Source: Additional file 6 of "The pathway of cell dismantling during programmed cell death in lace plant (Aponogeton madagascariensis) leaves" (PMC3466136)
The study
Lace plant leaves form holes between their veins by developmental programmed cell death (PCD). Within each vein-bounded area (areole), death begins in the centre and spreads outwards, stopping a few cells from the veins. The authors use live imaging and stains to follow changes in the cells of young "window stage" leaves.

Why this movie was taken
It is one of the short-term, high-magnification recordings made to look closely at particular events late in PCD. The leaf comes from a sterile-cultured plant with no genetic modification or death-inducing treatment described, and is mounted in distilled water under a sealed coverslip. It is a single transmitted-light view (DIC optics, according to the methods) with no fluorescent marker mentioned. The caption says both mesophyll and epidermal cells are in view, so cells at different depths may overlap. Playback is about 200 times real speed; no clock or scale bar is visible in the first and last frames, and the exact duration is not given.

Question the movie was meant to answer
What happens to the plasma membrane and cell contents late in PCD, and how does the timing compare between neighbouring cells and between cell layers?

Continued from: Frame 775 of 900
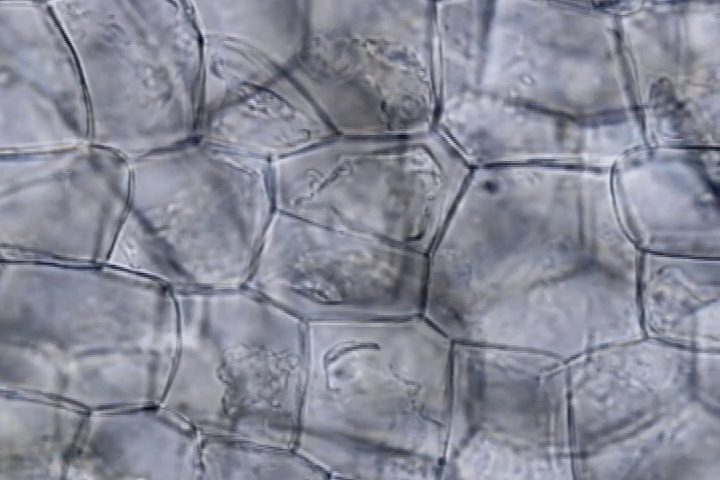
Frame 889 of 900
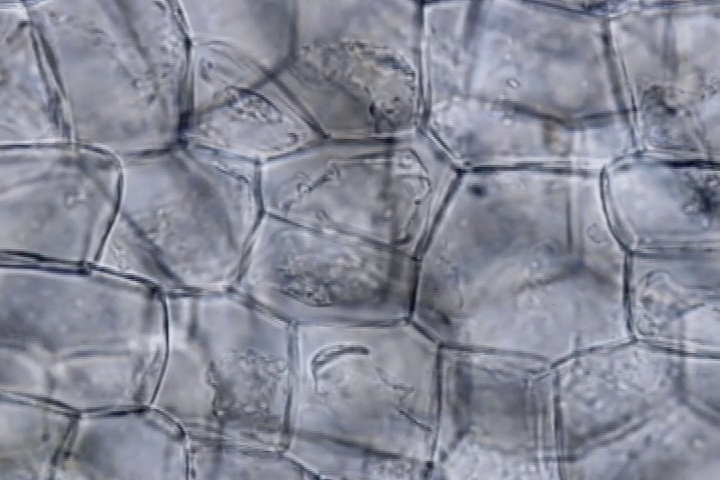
Two more epidermal cells lose turgor. The first is the outer side neighbour of the large cell that failed last. Its wall, still bulging into that cell at frame 775, starts to relax by frame 794 and is nearly straight by 813–832. Granular material gathers along its inner side during the same change, then moves little. No clear membrane gap can be traced, so the wall again reports pressure loss before obvious retraction, probably because membranes have become leaky.

The second is the cell at the far edge that had bowed into the large cell since the start. Between frames 873 and 877 the walls it shares with failed cells above and below shift together and pale granules appear inside. It had been in contact with a slack neighbour for almost the whole movie, so contact can be tolerated for a long time.

The cell that held the flat probable nucleus still bows into the rounded cell. Particles still move inside it, unlike in collapsed cells, and its nucleus remains pressed thin against the wall, so its vacuole is probably intact and swollen. The crumpled protoplast's neighbour also holds pressure. The older shrunken protoplasts barely change, supporting a limit to shrinkage while walls persist. Deep bands make no comparable move in this part of the movie.

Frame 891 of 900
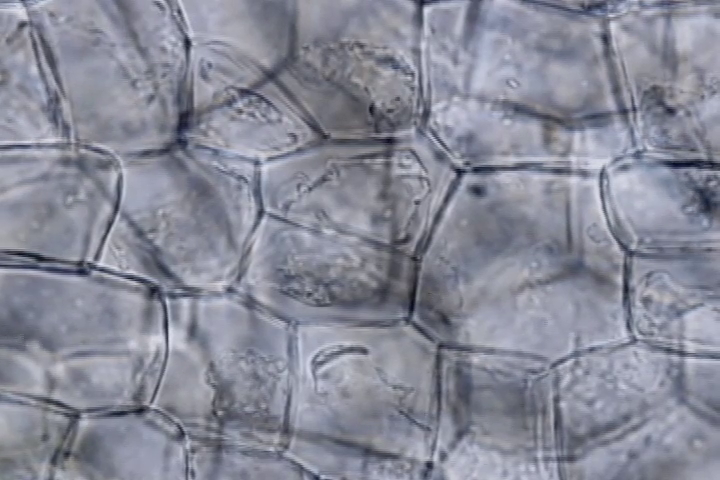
The epidermis does not visibly change over this very short interval: no further cell loses turgor and no plasma membrane moves. The crumpled protoplast keeps its ragged edge, its cluster of vesicle-like bodies and its distance from the wall facing its turgid neighbour. That neighbour still bows into it along a smooth curve, so its membranes are probably still holding pressure beside a cell that collapsed long before.

The rounded cell above keeps its scattered granules, and the two cells pressing into it hold their bulges. The lack of movement in the collapsed protoplasts fits the limit to shrinkage suggested earlier, but the interval is too short to test it. The deep bands also stay in place, adding nothing on mesophyll timing.

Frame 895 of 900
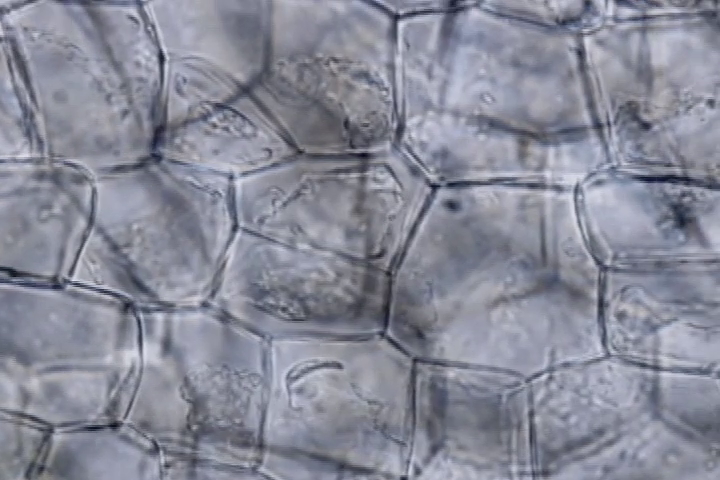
The epidermis takes no new step in dismantling. The whole leaf jumps sideways and slightly along its length, probably because the mount moved, and the brief doubling of walls during the jump is two positions blended, not membranes separating. Every retracted protoplast travels with its own wall: the crumpled granular mass, the folded membrane of the small curved cell and the crescent of the first cell to collapse all keep their spacing. They are therefore still anchored or wedged in place long after losing turgor.

The turgid cells keep their bulges too, including the crumpled protoplast's neighbour and the cell pressing into the rounded one, so this disturbance does not trip their membranes.

The deep walls, probably mesophyll, shift by about the same amount as the epidermal walls and keep their arrangement. A slide, even a larger one, need not rearrange the deep layer. The deep bands that moved relative to the epidermis at frames 659–661 therefore probably reflect a real change in the mesophyll rather than the slide alone.

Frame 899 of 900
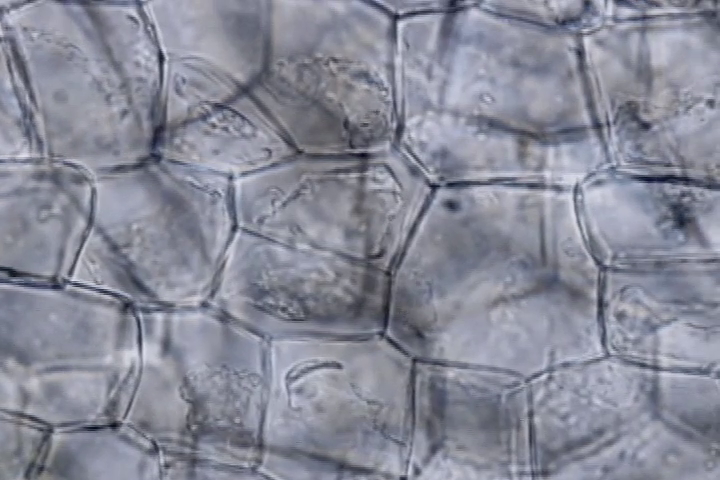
The epidermis ends the movie without a further step: no plasma membrane moves, and the leaf lies still after its last slide. The shrunken protoplasts, including the crumpled granular mass and the first collapsed cell's crescent, keep their spacing from walls that remain standing. The cell that held the flat probable nucleus still bows in a smooth curve into the rounded cell, so its membranes probably still hold pressure beside a cell that failed long before.

This interval is too short to show whether the survivors are about to fail. Across the whole movie, epidermal cells lost turgor one by one or in small groups, and where a membrane could be traced, retraction generally followed. The deep walls, probably mesophyll, stay put here. Earlier, several epidermal cells failed some 15–50 frames after deep outlines beneath them shifted, so the mesophyll often went first. Other deep shifts came under epidermis that was already slack, so the order is a tendency rather than a rule.

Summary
In this leaf, living epidermal cells press their protoplasts against the walls by turgor. Late in PCD they lose that pressure, and their plasma membranes then shrink inward while the walls stay standing. Playback rate does not fix real durations, so times are frames.

Two epidermal cells had probably failed before frame 1. Deep outlines, probably mesophyll, then shifted on that side (111–131), and two epidermal cells lost turgor at about 167–181. A deeper cell gave way at 273–283; the cell above it lost turgor by about 305, released its corner by 311, then shrank slowly and nearly paused by 439. The central cell failed at 449–455, the next two at 515–537. Others followed, some away from this cluster, including the rounded and curved cells at 601–611, a large cell by 699 and two more at 794–832 and 873–877.

Contents became granular, folded masses that changed little afterwards. At 899 at least two cells were still turgid beside failed neighbours. Tonoplast failure and membrane leakage are the probable causes, but neither was seen directly.

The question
The movie answers much of this. In several epidermal cells the plasma membrane clearly retracts from an intact wall, and contents gather into granular, folded remnants (frames 302–389, 517–568, 601–661). Where both could be followed, wall relaxation came before or with visible retraction. Retraction can combine a snap with slow shrinkage.

Neighbouring cells are clearly out of step: epidermal failures spread over more than 700 frames, yet one pair failed almost together, and some cells survive at 899. Between layers, the deeper one often goes first. Cell-shaped deep outlines shifted within 4–20 frames while the epidermal walls above stayed in place, unlike the true refocus at 219, and overlying epidermal cells lost turgor about 15–50 frames later (111–131, 273–283, 425–437, 579–591). This is not a rule: deep shifts at 637–661 and 761–773 lay under epidermis already slack, and some epidermal failures had no recent deep shift. No mesophyll membrane was resolved, so loss of mesophyll turgor is inferred.

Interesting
1. A small body, probably a vacuolar aggregate, wanders in most turgid cells and stops before pressure is lost: about frame 405 against 449 in the central cell, 471 against 515 in the cell above, 511 against 533 in the next. This suggests tonoplast failure comes first, then turgor loss, then retraction. The order is clear in these cells; the link to the tonoplast is an inference. Tonoplast and plasma-membrane markers with pressure-probe readings would test it.

2. Deep failure may prime the cells above by removing support or passing a signal, yet some cells stay turgid between failed neighbours. The flat-nucleus cell survives to 899 while its nucleus is pressed to about half its height, probably by vacuolar swelling. Each cell may have its own threshold. The timing is well supported, the causation is a guess. Laser ablation of single mesophyll cells would test it.

3. Protoplasts shrink in distilled water, then stop. Ordinary plasmolysis should not occur there, so leakage with cytoskeletal or gel-like contraction is possible, and wall attachments may set the limit. The plateau is moderately certain; contraction is speculative. Impermeant dyes, actin inhibitors and wall–membrane attachment imaging would test this.

